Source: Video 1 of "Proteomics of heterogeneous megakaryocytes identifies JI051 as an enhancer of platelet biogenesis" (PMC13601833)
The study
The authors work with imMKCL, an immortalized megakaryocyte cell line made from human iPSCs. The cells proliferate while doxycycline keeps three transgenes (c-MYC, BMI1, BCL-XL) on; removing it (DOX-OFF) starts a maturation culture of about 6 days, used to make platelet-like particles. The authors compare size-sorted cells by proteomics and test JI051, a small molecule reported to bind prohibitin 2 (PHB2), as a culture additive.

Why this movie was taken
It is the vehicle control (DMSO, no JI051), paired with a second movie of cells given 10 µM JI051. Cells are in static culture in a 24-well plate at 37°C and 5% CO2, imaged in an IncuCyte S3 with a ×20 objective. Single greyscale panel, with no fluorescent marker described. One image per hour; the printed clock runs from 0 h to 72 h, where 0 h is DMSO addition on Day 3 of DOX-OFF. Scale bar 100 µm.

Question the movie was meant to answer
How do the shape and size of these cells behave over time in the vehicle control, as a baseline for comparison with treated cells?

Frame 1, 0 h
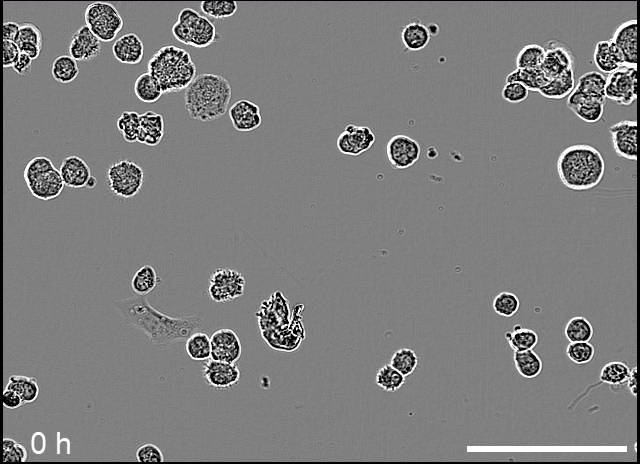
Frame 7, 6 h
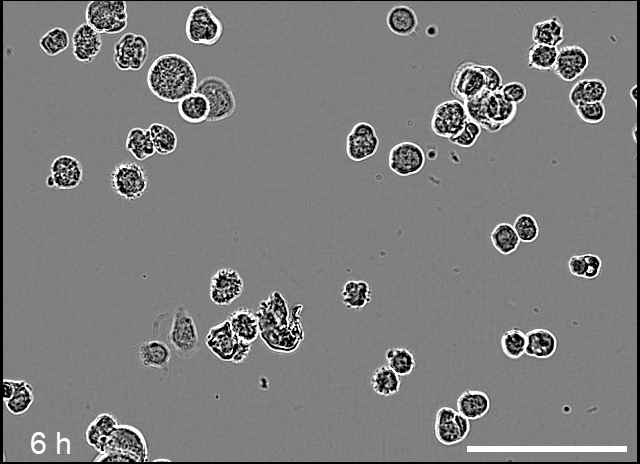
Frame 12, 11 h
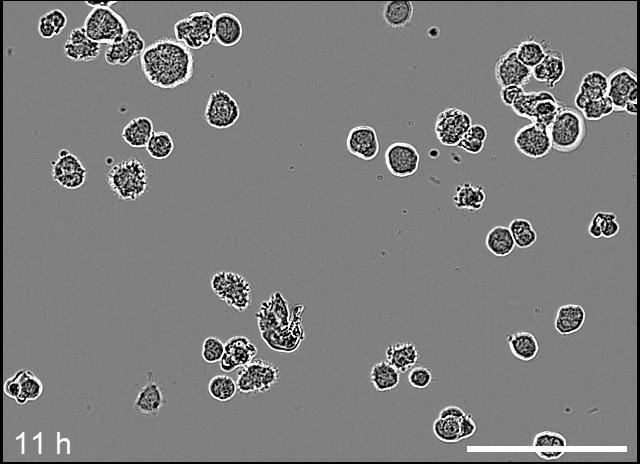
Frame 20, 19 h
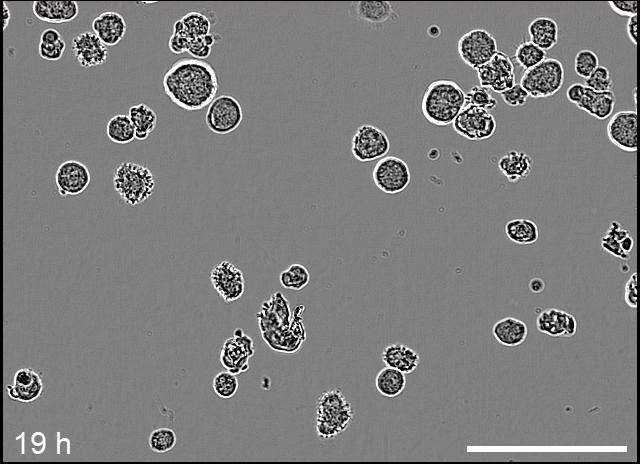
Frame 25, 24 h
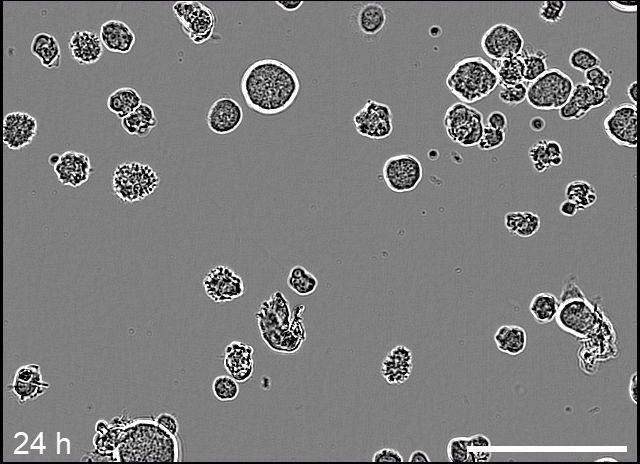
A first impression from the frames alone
A flat adherent cell re-rounds for almost three days, then becomes a beaded, branched body within about an hour. Seen: a low-contrast cell stays near one position and alternates between flat, tapered (41 h), knobbed (43-51 h) and round states. At the same place a tapered cell at 68 h becomes a thin body with arms at 69 h and a beaded arc spanning tens of micrometres by 72 h. Inference: substrate adhesion may hold a cell in a reversible state until a fast all-or-none conversion, and its brief tapers could be aborted attempts. Identity rests on position across hourly frames.

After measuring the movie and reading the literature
Anchored cell holds 67 hours, then opens abruptly
One cell in a platelet-forming culture stayed at nearly the same spot for about 67 hours, flattening and rounding several times, then became a branched and beaded body over two to three hourly frames; whether it was making platelets or dying cannot be told from this movie.

What would decide the meaning is missing: no tubulin marker, death dye, fast imaging, or conversion rate for floating cells. The account below is one cell and one event.

The observation is real. A pale cell at upper left can be followed by eye in every hourly frame. Over 67 h it moved a net 14 um, with a median hourly step of 1.6 um against 3.5 um for other round single cells, while debris barely shifted. Attachment is inferred from this. Its edge halo alternates between long pale and long bright periods, and a low halo goes with larger area (r = -0.65), as real spreading would give. A taper at 41-42 h reverts by 43 h; a knob present from 32 to 50 h may be attached debris.

The end is abrupt. The cell is round at 66 h, ragged at 67 h, compact with a vacuole-like inclusion at 68 h, armed with thick and thin processes at 69 h, and a beaded loop at 70 h that keeps its shape to 72 h, about 57 um across by eye. Only the branching fits within one hour. The 68-69 h link rests on position.

The likeliest reading is ordinary: a loosely attached megakaryocyte that spreads and rounds, then undergoes a terminal proplatelet-type change near day 6, when about a fifth of control cells carry extensions. Rapid conversion of the whole cytoplasm is already described. Apoptotic disassembly is nearly as likely: the cell compacts first, processes come from several sides rather than one pole, and dying monocytes rapidly extend thin protrusions that bead. The later stillness decides nothing, because the beaded body scored 0.72-0.74, the same cell when round 0.55-0.83, and an intact tailed cell up to 0.88. The two readings may overlap.

The claim that adhesion delays an all-or-none switch has little support. Of 2 anchored cells followed to the end of this movie, 1 opened; the other made a tail for about 12 h, lost it and was intact at 72 h. Tapers can therefore revert in these 2 cells, but nothing shows that they are aborted attempts. Other flat cells were lost from view. Two flat patches in the JI051 movie were not seen to open, one with uncertain continuity.

The source text does not describe this cell; its figures could not be viewed and the review history was searched, not read in full. What remains new is one long single-cell history, a new case of a known kind.

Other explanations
1) Apoptotic disassembly with beaded protrusions (about 40%). For: contraction at 68 h, several thin processes together at 69 h, beads by 70 h; apoptotic THP-1 cells rapidly extend multiple thin protrusions that become beads on a string. Against: thick arms persist to 72 h; no classical blebbing phase was captured; no dye. Persistence of shape does not decide: correlation was 0.72-0.74 for the beaded body, 0.55-0.83 for the same cell when round and 0.68-0.88 for the tailed cell at 59-64 h (0.20 and 0.33 earlier). String-bearing regions gave 0.13-0.40, but those boxes hold several moving cells, so they are a poor comparison. Proplatelets after latrunculin were caspase-dependent, so the two readings may overlap.
2) Adhesion holds the cell until an all-or-none switch, tapers being aborted attempts (about 5%). For: long hold and two reverted tapers, one in each of 2 cells. Against: 1 of 2 anchored cells followed to the end opened; 0 of 2 flat patches in the other movie; no adhesion measurement, no rate for floaters.
3) Identity swap (about 3%). Against: hourly continuity and small steps. The 68-69 h link rests on position, with fragments close by.
4) Focus or stage artefact (<1%): the shape change is local; static debris stays in place.

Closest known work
Nearest: PMC3335122 (opened, passages): human megakaryocytes on fibrinogen spread and form proplatelets; formation is said usually to start at one pole and rapidly convert the whole cytoplasm; patients' cells start at multiple poles. Same: attached cell, rapid whole-cell conversion. Differs: primary cells on coated matrix, no days-long record of one cell in the passages read.
PMC4490561 (opened, passages): beaded apoptopodia of dying monocytes, mostly imaged every 2 min. Same: abrupt thin protrusions that bead. Differs: monocytes, mostly induced death.
PMC4397066 (opened, passages): latrunculin-induced proplatelet formation is caspase-dependent. Same: proplatelets linked to apoptosis. Differs: population assay of cord-blood cells.
PMC12194186 (search result only): same cell line, platelet yield and microtubule destabilization.
Left as new: only the 67 h hourly history of one uncoated-plate-type culture cell before its opening; coating is not stated in the passages read.

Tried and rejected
Two segmentation runs failed (index error; black border filled the mask) and were not used; cropping fixed it. Automatic extent failed (component covered the frame), so span is by eye. Stillness as a sign of death was rejected: the intact round cell and the tailed cell scored as high. Drift was rejected. Not done: conversion rate of floating cells, which could not be followed reliably. Searches 31-33 and 38 for live proplatelet timing gave no direct match, and papers outside the open collection were not searched.

